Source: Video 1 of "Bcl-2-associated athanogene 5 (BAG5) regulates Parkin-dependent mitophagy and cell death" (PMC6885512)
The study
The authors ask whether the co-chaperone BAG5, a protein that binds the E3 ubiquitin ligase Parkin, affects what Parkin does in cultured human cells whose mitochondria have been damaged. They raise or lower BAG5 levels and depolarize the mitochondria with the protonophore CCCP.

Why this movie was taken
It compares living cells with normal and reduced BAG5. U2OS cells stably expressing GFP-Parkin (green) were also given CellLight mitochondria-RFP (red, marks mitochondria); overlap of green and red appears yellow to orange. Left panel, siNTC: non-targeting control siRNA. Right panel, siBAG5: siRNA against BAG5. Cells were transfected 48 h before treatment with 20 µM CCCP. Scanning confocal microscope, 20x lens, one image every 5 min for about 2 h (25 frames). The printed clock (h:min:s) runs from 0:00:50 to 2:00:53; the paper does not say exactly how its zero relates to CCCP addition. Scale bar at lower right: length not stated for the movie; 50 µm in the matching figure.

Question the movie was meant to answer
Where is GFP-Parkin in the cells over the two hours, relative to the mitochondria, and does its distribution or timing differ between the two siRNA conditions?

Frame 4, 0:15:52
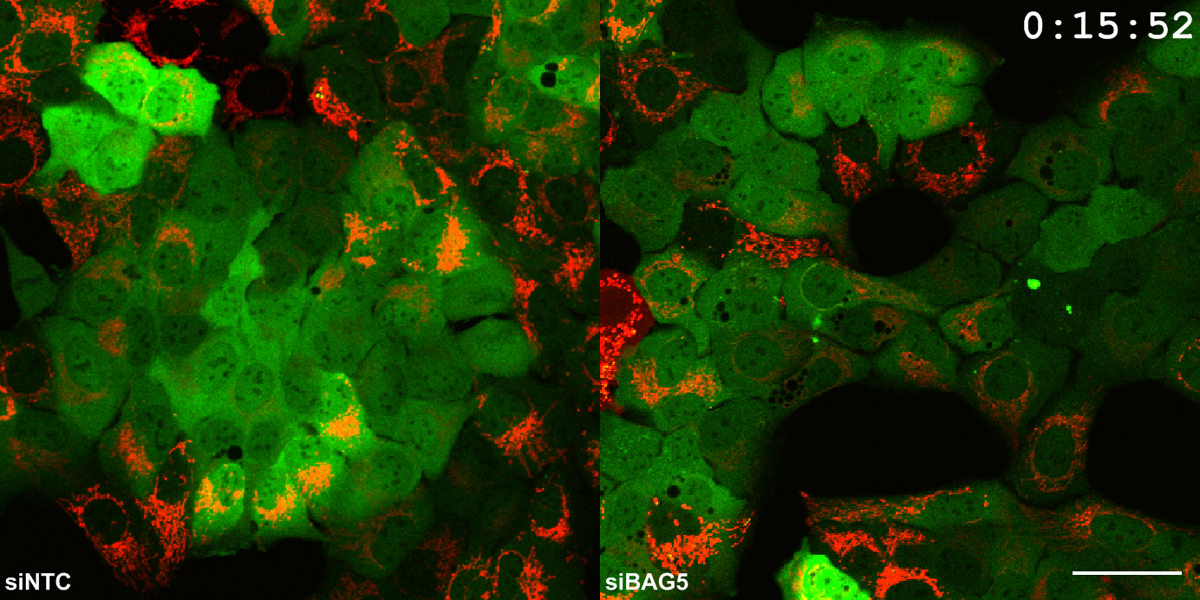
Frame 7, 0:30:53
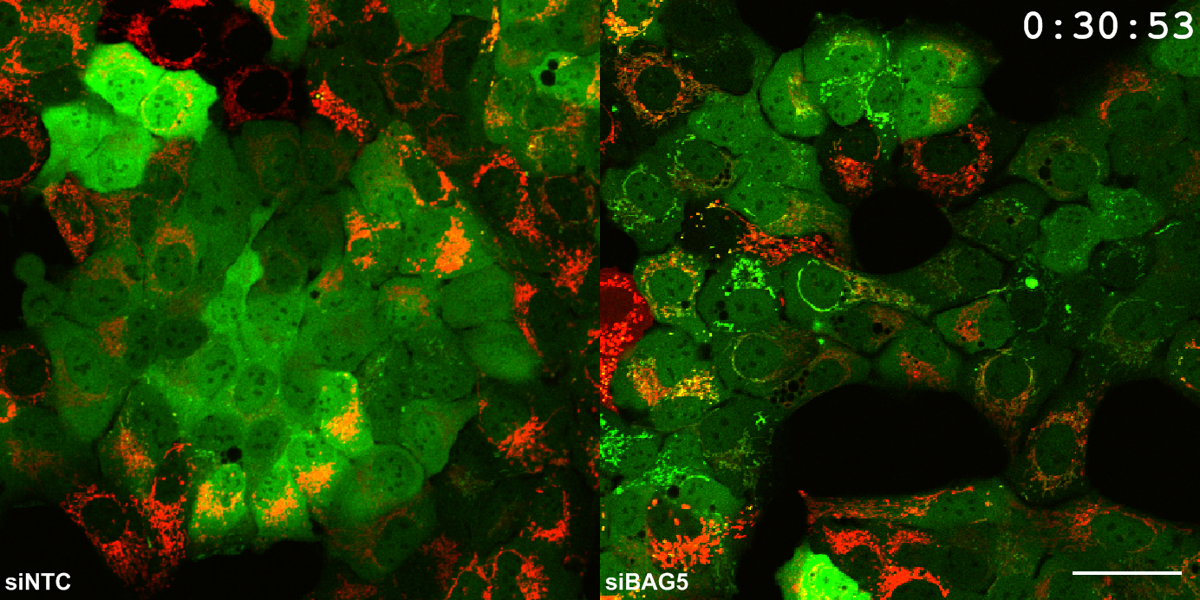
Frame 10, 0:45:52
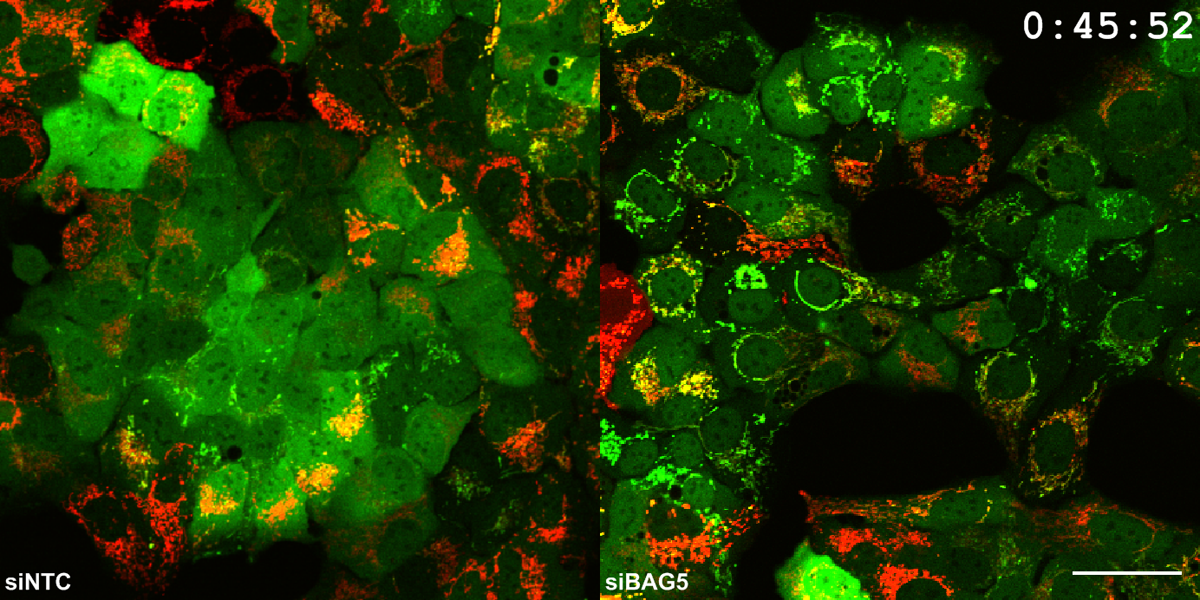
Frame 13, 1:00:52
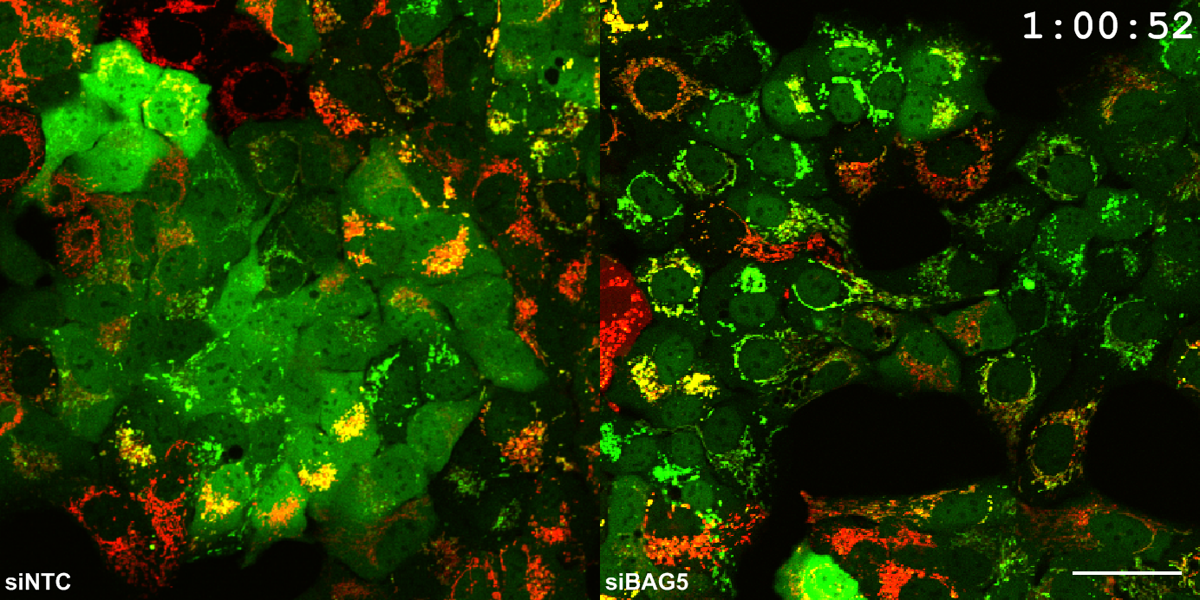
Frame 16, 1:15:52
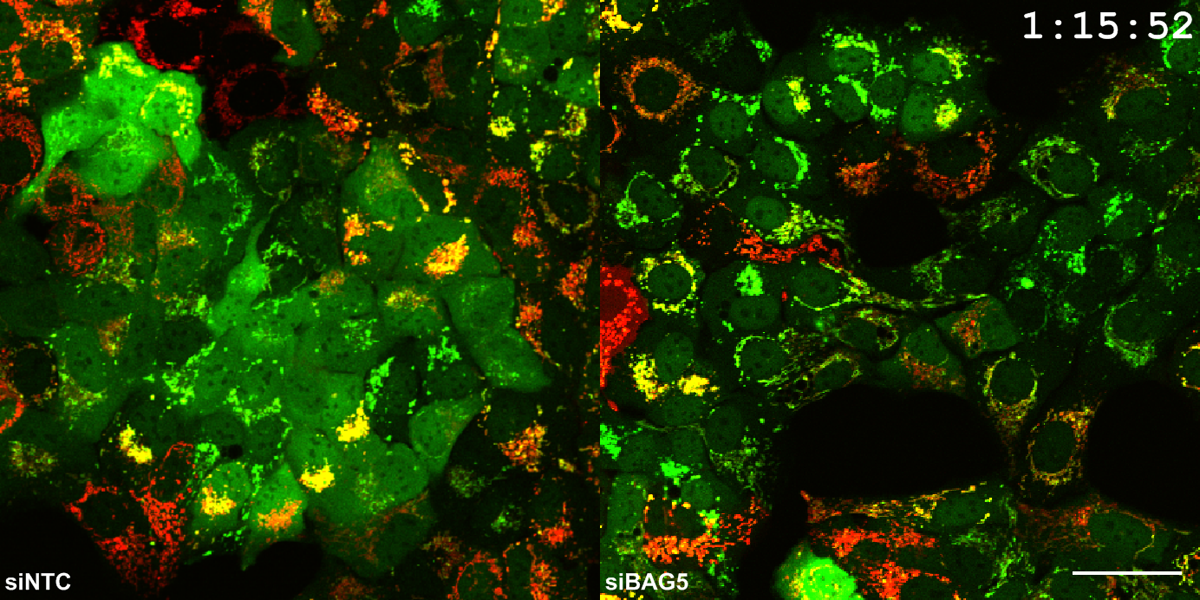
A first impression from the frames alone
BAG5 depletion shifts the onset and synchrony of Parkin loading more than its endpoint. Seen: siBAG5 cells show the first grains and arcs by frame 4, which are widespread by frames 6-7. siNTC cells become clearly granular only at about frames 8-10 and keep loading until late. My earlier estimates of the marker area carrying concentrated Parkin were 20% against 3% at frame 7, and 57% against 52% at frame 25. Inference: BAG5 may set the length of the lag before phospho-ubiquitin feedback takes off, rather than the final binding capacity. A longer threshold phase would also explain the wider spread of onsets in siNTC. Only one field per condition is shown, so density and CCCP delivery remain confounders.

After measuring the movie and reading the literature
With less BAG5, Parkin gathers sooner and faster
After mitochondria are damaged, cells with less BAG5 gather Parkin on them sooner and also finish loading faster once begun, while control cells reach a similar level about half an hour later.

When mitochondria lose their potential, PINK1 builds up on them, marks ubiquitin and draws in Parkin, which makes more ubiquitin to be marked. The first reader saw GFP-Parkin gather earlier in BAG5-depleted cells and suggested that BAG5 sets only the wait before this feedback takes off.

What could not be tested comes first: there is one field per condition, no membrane-potential dye, and the clock is not tied to CCCP addition. The cause of the kinetics in this pair of fields is therefore not shown by the movie.

The earlier start is real. Of 41 control cells, 40 reach 20% of their maximum later than the median BAG5-depleted cell; medians are 52 and 30 min. The gap survives matching for GFP-Parkin brightness, a tile analysis without outlines, and an area measure like the reader's: 3.6 versus 17.1% at frame 7, 49% in both at frame 25.

The 'lag only' reading does not hold here. Of the same 41 control cells, 36 also rise more slowly than the siBAG5 median. The control curve is the siBAG5 curve stretched about 1.7-fold, not delayed, and the method recognises a noisy true delay in 198 of 200 trials. But this is not specific to BAG5: late and early cells inside each condition differ by the same kind of stretch, and the siRNA explains no extra rise time once onset is known. A cell that starts late loads slowly, whichever siRNA it received.

Synchrony is weak: control onsets spread wider in minutes only at the very start, and the fields are equally spread by half-loading. Endpoints look alike, but 22 of 41 controls were still rising at the end while siBAG5 cells had declined. Nuclear Parkin falls later in controls as a median trace, but not significantly per cell (p=0.078).

The paper already reports the main point. Fig. 1e, from three blinded experiments, shows earlier recruitment at 30-60 min and convergence near 99%; a second siRNA and a rescue are shown. A delay followed by feedback is described elsewhere, and USP30 has been proposed as a trigger threshold. My reading of Fig. 1e gives a factor near 1.3, so these fields look stronger than average; siBAG5 onsets run left to right, so uneven CCCP arrival may contribute. The deciding test is per-cell lag and rise in replicate fields with a potential dye.

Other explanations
1. Lag only, feedback unchanged (first reader). For: onset differs strongly; peak amplitude similar. Against: rise differs in 36 of 41 siNTC cells and a pure shift fits about 8 times worse. Likelihood 0.12 in this movie.

2. Uneven or slower CCCP action between fields. For: siBAG5 onset runs left to right (rho 0.51, p=0.0006), neighbours match (r 0.55; siNTC 0.26, p=0.07); siBAG5 left half t20 26.8, right half 32.5 min (20 and 22 cells); siBAG5 is gappy and siNTC packed; clock zero not tied to CCCP. Against: siNTC still lags the slower siBAG5 half (p=0.0001; rise only p=0.04; stretch 1.58), and Fig. 1e repeats the effect. Likelihood as main cause 0.1; as contributor 0.5, and it could account for this field's factor (1.7) exceeding the paper's mean (about 1.3).

3. GFP-Parkin expression (siNTC brighter, 84 vs 60 grey levels). For: panels differ. Against: same delay in matched bins; no correlation in siNTC (rho -0.04). The lowest siNTC bin has only 6 cells and the saturated brightest cells were not tested. Likelihood 0.05.

4. Detection or saturation artefact. Against: grains visible by eye, low saturation, nuclear/total GFP falls later in siNTC as a median trace. For: per cell that nuclear test is not significant (p=0.078). Likelihood 0.03.

5. BAG5 through PINK1 stability. The 2014 paper has BAG5 stabilising PINK1, predicting slower recruitment on knockdown, opposite to what is seen. Likelihood 0.1.

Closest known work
PMC6885512 (opened; the source, nearest): same cells, same knockdown, earlier recruitment and equal endpoint. What is left: lag and rise measured per cell in one pair of fields.

PMC6694515 (opened, passages): single-cell TMRM, PINK1 and Parkin dynamics in HeLa; describes feed-forward loops creating a delay, then positive feedback, the reader's framework. Differs: varies CCCP; BAG5 did not appear in the passages read.

PMC7362391 (opened, passages): USP30 sets a trigger threshold for PINK1-Parkin amplification. Same idea of a brake; another protein; no Parkin onset curves in the passages read.

PMC6030704 (opened, passages): USP30 upstream of PINK1 sets a threshold for basal mitophagy; not BAG5.

PMC6768853 (opened, passages): BAG5 with hexokinase-II as gatekeeper; knockdown sensitizes mitophagy. Same direction; different trigger.

PMC3901670 (opened, passages): BAG5 stabilises PINK1 and knockdown lowers it; predicts the opposite sign.

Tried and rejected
Pure shift of the curve (rejected; noisy shift control passed 198 of 200). My first shift control used noise-free copies and was too easy, so it was replaced. Stretch as specific to BAG5 (not supported: also within each condition). GFP brightness as cause (rejected in matched bins). General desynchronisation of controls (only at first onset). Mitochondria-RFP level as predictor of onset (rho -0.09 and -0.04). Raw nuclear GFP loss as an independent clock (bleaching and frame 6 contaminate it; the ratio version agrees in median trace but not significantly per cell). The first regression dropped one slow-rising siBAG5 cell; keeping it changes nothing. Tile analysis without outlines agrees: t10 46 vs 31 min, 10-90% rise 48 vs 32 min. Literature searches for BAG4/BAG2, single-cell variability and models gave no direct match.

